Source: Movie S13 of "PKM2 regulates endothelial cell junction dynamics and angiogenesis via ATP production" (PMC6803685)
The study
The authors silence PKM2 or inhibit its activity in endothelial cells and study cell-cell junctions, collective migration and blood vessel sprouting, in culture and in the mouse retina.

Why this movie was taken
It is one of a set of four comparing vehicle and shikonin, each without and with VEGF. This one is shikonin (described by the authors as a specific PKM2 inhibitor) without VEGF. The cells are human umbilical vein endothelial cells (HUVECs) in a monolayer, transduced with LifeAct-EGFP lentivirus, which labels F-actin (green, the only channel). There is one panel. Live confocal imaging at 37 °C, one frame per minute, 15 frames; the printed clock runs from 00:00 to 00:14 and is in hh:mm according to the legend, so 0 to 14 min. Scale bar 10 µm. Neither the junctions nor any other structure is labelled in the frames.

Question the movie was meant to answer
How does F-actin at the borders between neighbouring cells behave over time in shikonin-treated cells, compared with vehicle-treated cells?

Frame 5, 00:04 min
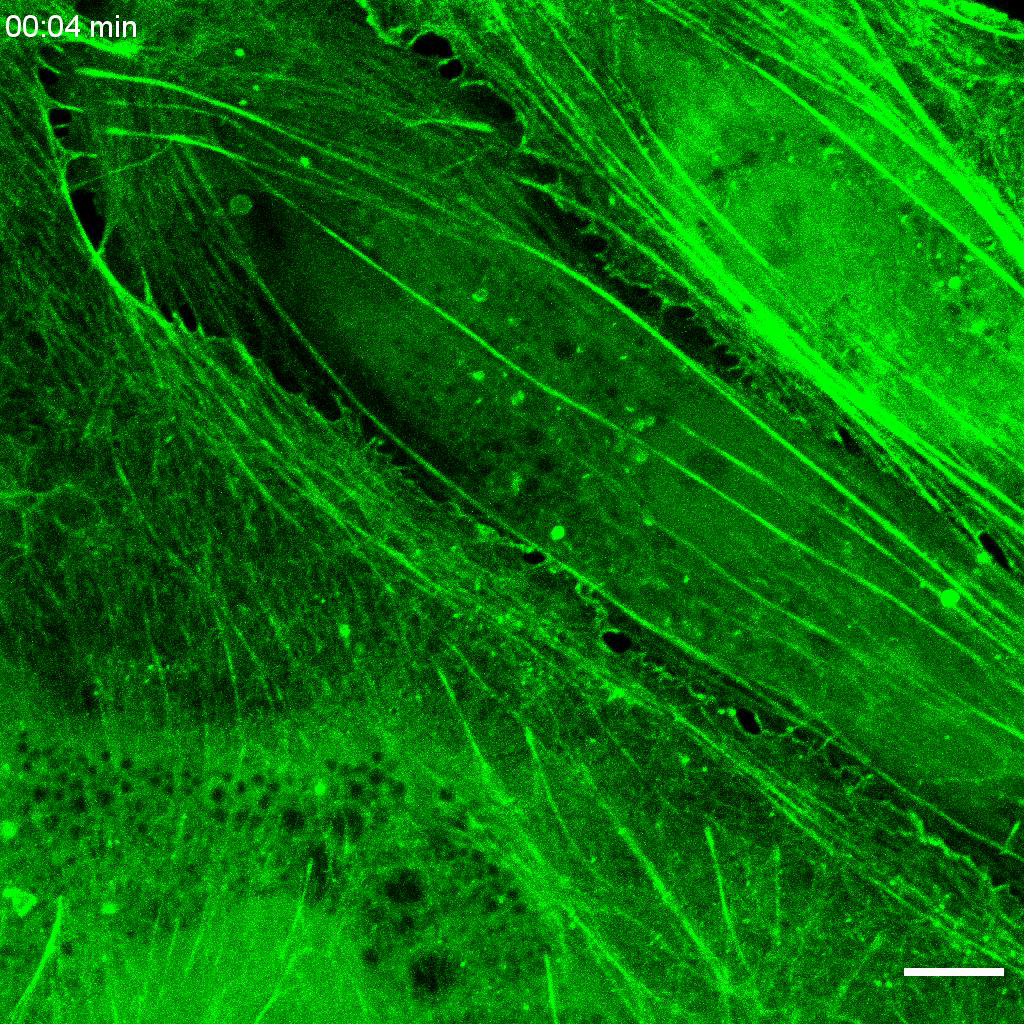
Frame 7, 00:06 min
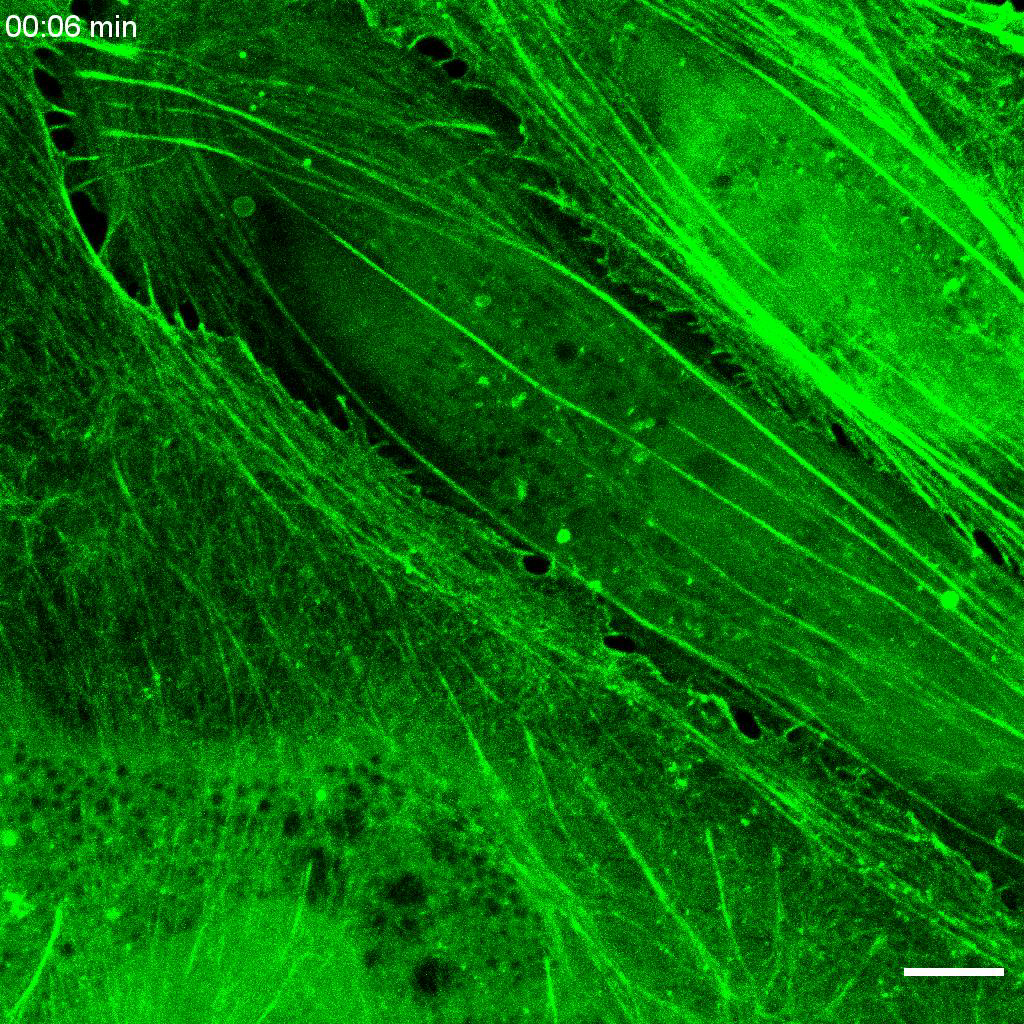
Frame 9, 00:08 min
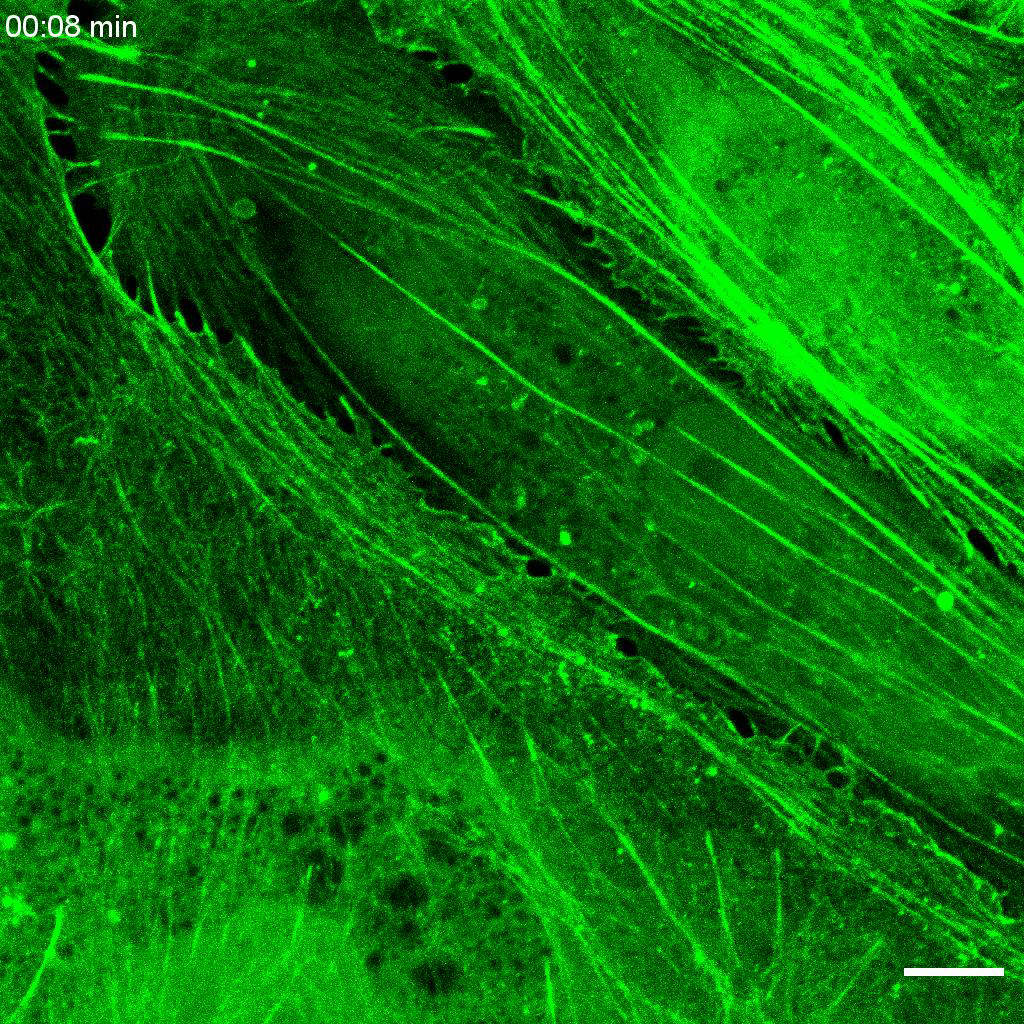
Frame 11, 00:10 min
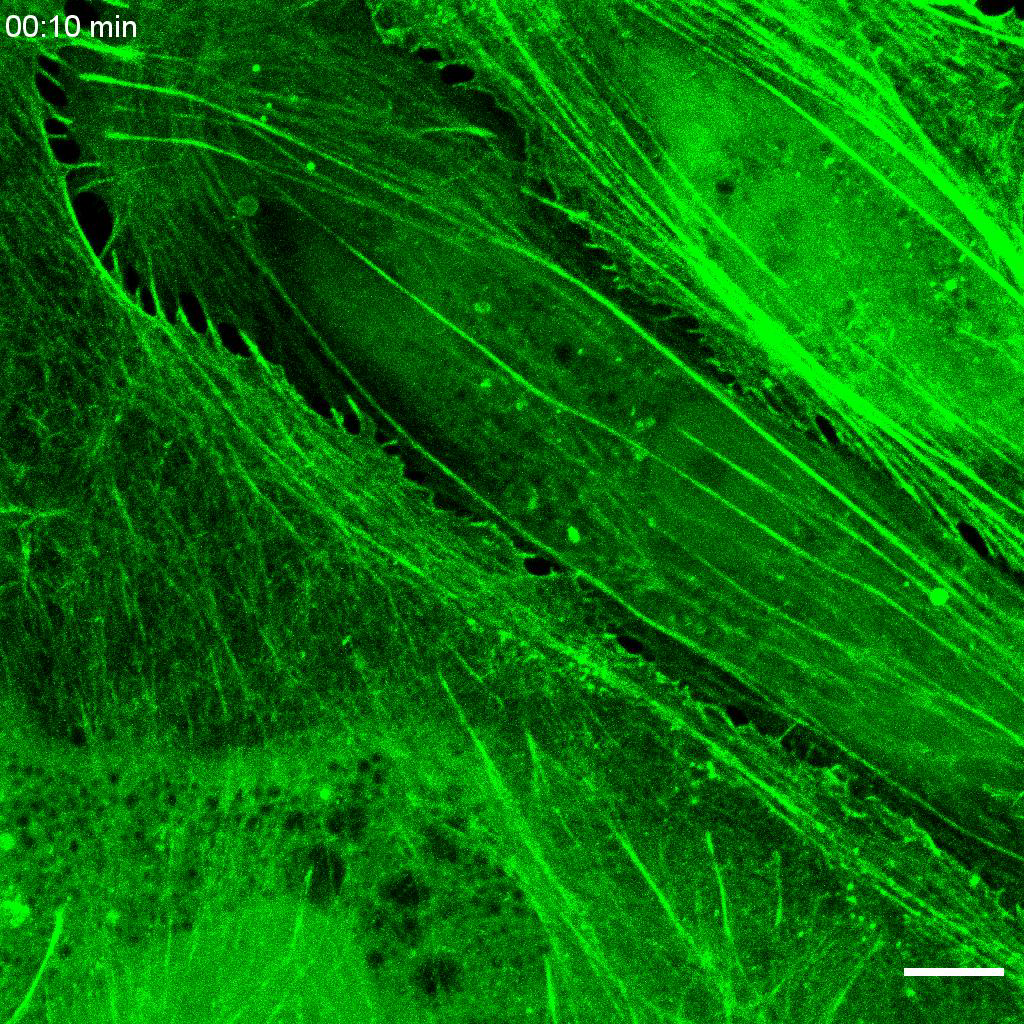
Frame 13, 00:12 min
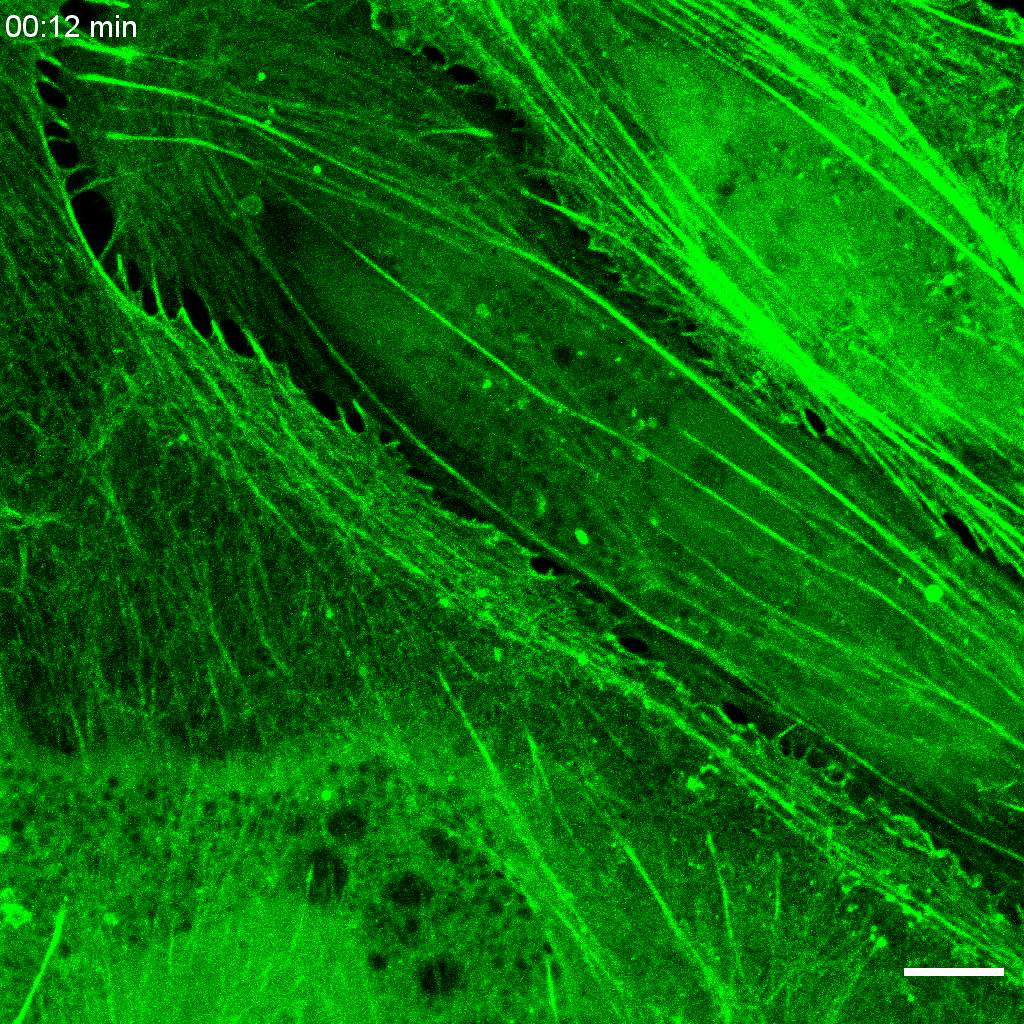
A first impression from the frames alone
Two oval gaps travel along the border toward the tip while the adjacent stress-fibre bundle stays put. Seen: the first oval gap keeps its identity from about 4 min and slides roughly 5 µm toward the elongated cell's tip. A second, larger gap further along drifts the same way by a few µm and lengthens. The neighbour's thick bundle and a compact F-actin body inside the neighbour hardly move, so stage drift is unlikely. Inference: the openings are not fixed tears. They are carried by a moving membrane or cortex, or they travel by opening at the front edge and resealing at the rear. Resealing would mean adhesion is still being made under shikonin even though no large gap closes.

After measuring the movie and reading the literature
Two border gaps drift with neighbouring actin fibres
At one border between blood-vessel cells, two small dark gaps slid about 5 µm in the same direction as the neighbouring cell's actin fibres, which were not stationary as first reported, but whether the fibres carry the gaps is untested and part of the timing speaks against simple carriage.

What could not be tested comes first: without membrane, VE-cadherin or myosin labels, neither gap opening, adhesion turnover nor contraction can be shown here. A count also speaks against any general rule: only 13 of 31 testable gaps in four LifeAct movies moved like actin beside them.

What is seen is narrower. At one upper border, 2 of 2 F-actin-poor ovals slide toward the elongated cell's upper-left tip. Gap 1 moves 4.4-4.9 µm from frame 5; gap 2, present from the start, moves 4.4 µm at its rear and 5.9 µm at its front and lengthens by half. Each stays one object, and landmarks elsewhere move in other directions, so this is not stage drift.

The first reader's fixed references were wrong. The compact actin body belongs to the elongated cell and moves 2.9 µm. Neighbour fibres 4-6 µm from the border near gap 2 also slide along the border, fading with depth, while the other end of the bundle moves the opposite way. Synthetic sideways shifts do not create this signal on the neighbour side, and an imposed slide is recovered.

The leading explanation, about even odds, is partial carriage by the neighbour's peripheral actin. Timing weakens it. In the first three minutes gap 2 hardly moves although fibres are already sliding, and in the VEGF movie S14 it stalls while they continue. Beside gap 1, deeper fibres move more slowly than the gap. The elongated cell shares some of the drift. The bright node gains signal in S13 but loses it in S14, so contraction toward it is not established. Opening in front with resealing behind remains a serious rival, alone or combined.

S14 shows the same field. Both gaps are visible at its start and gone by frame 8, replaced by a ruffled actin edge. So 2 of 2 gaps at this border closed under shikonin; attributing this to VEGF rests on timing only. Gaps translate in both vehicle movies, so shikonin specificity is not supported.

Figure 7, including the LifeAct stills, and the passages read do not report gap travel. The nearest opened paper describes highly dynamic HUVEC junctions attached to stress fibres, and gap closure by JAIL is known. What remains is one border's example of gaps displaced along it with neighbouring actin: modest interest.

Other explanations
1. Opening at the front and resealing at the rear, alone or with slip (about 25%). For: gap 2's edges move unequally, gap 1 shrinks, gap speed departs from fibre speed. Against: the fibres beside the gaps do move the same way.
2. Shared movement of both cells near the right edge (about 15%). For: actin body (-28,-8) px. Against: gap 2 moves about twice as far.
3. Scissor effect of oblique fibres shifting sideways (about 10%). For: fibres are oblique and shift 0.5-1.5 µm sideways. Against: not reproduced synthetically, though that test warped one frame and lacked fibre turnover.
4. Drift or repeated frames (<1%): excluded.
5. Shikonin-specific behaviour: not supported; gaps translate in 2 of 2 vehicle movies.

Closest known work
Nearest opened: PMC2845098 (passages): HUVEC junctions attached to stress-fibre ends are highly dynamic, form with movements of cell borders and depend on ROCK. Same: border dynamics coupled to stress fibres. Left as new: a persistent gap displaced along a lateral border with neighbouring actin, once.
PMC5738342 (passages): lateral JAIL allow relative cell movement; JAIL quickly close gaps. No gap tracking in passages read.
PMC7815704 (passages): JAIL close spontaneous gaps, citing Gomez-Escudero 2019, which I take to be this source paper. No gap travel in passages read.
Not opened, abstract openings only: PMC12454053, gap/JAIL cycling; PMC8265563, review of junctions and actomyosin.

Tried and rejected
Drift: rejected. Serial openings: rejected. Stationary neighbour bundle: rejected near the gaps. Scissor effect: not reproduced. General rule that gaps follow adjacent actin: not supported, 13 of 31 (chance level not computed, lenient match rule). Node compaction: not established, dims in S14. Checks and the synthetic part of a check failed with code errors; the last was rerun as a check.

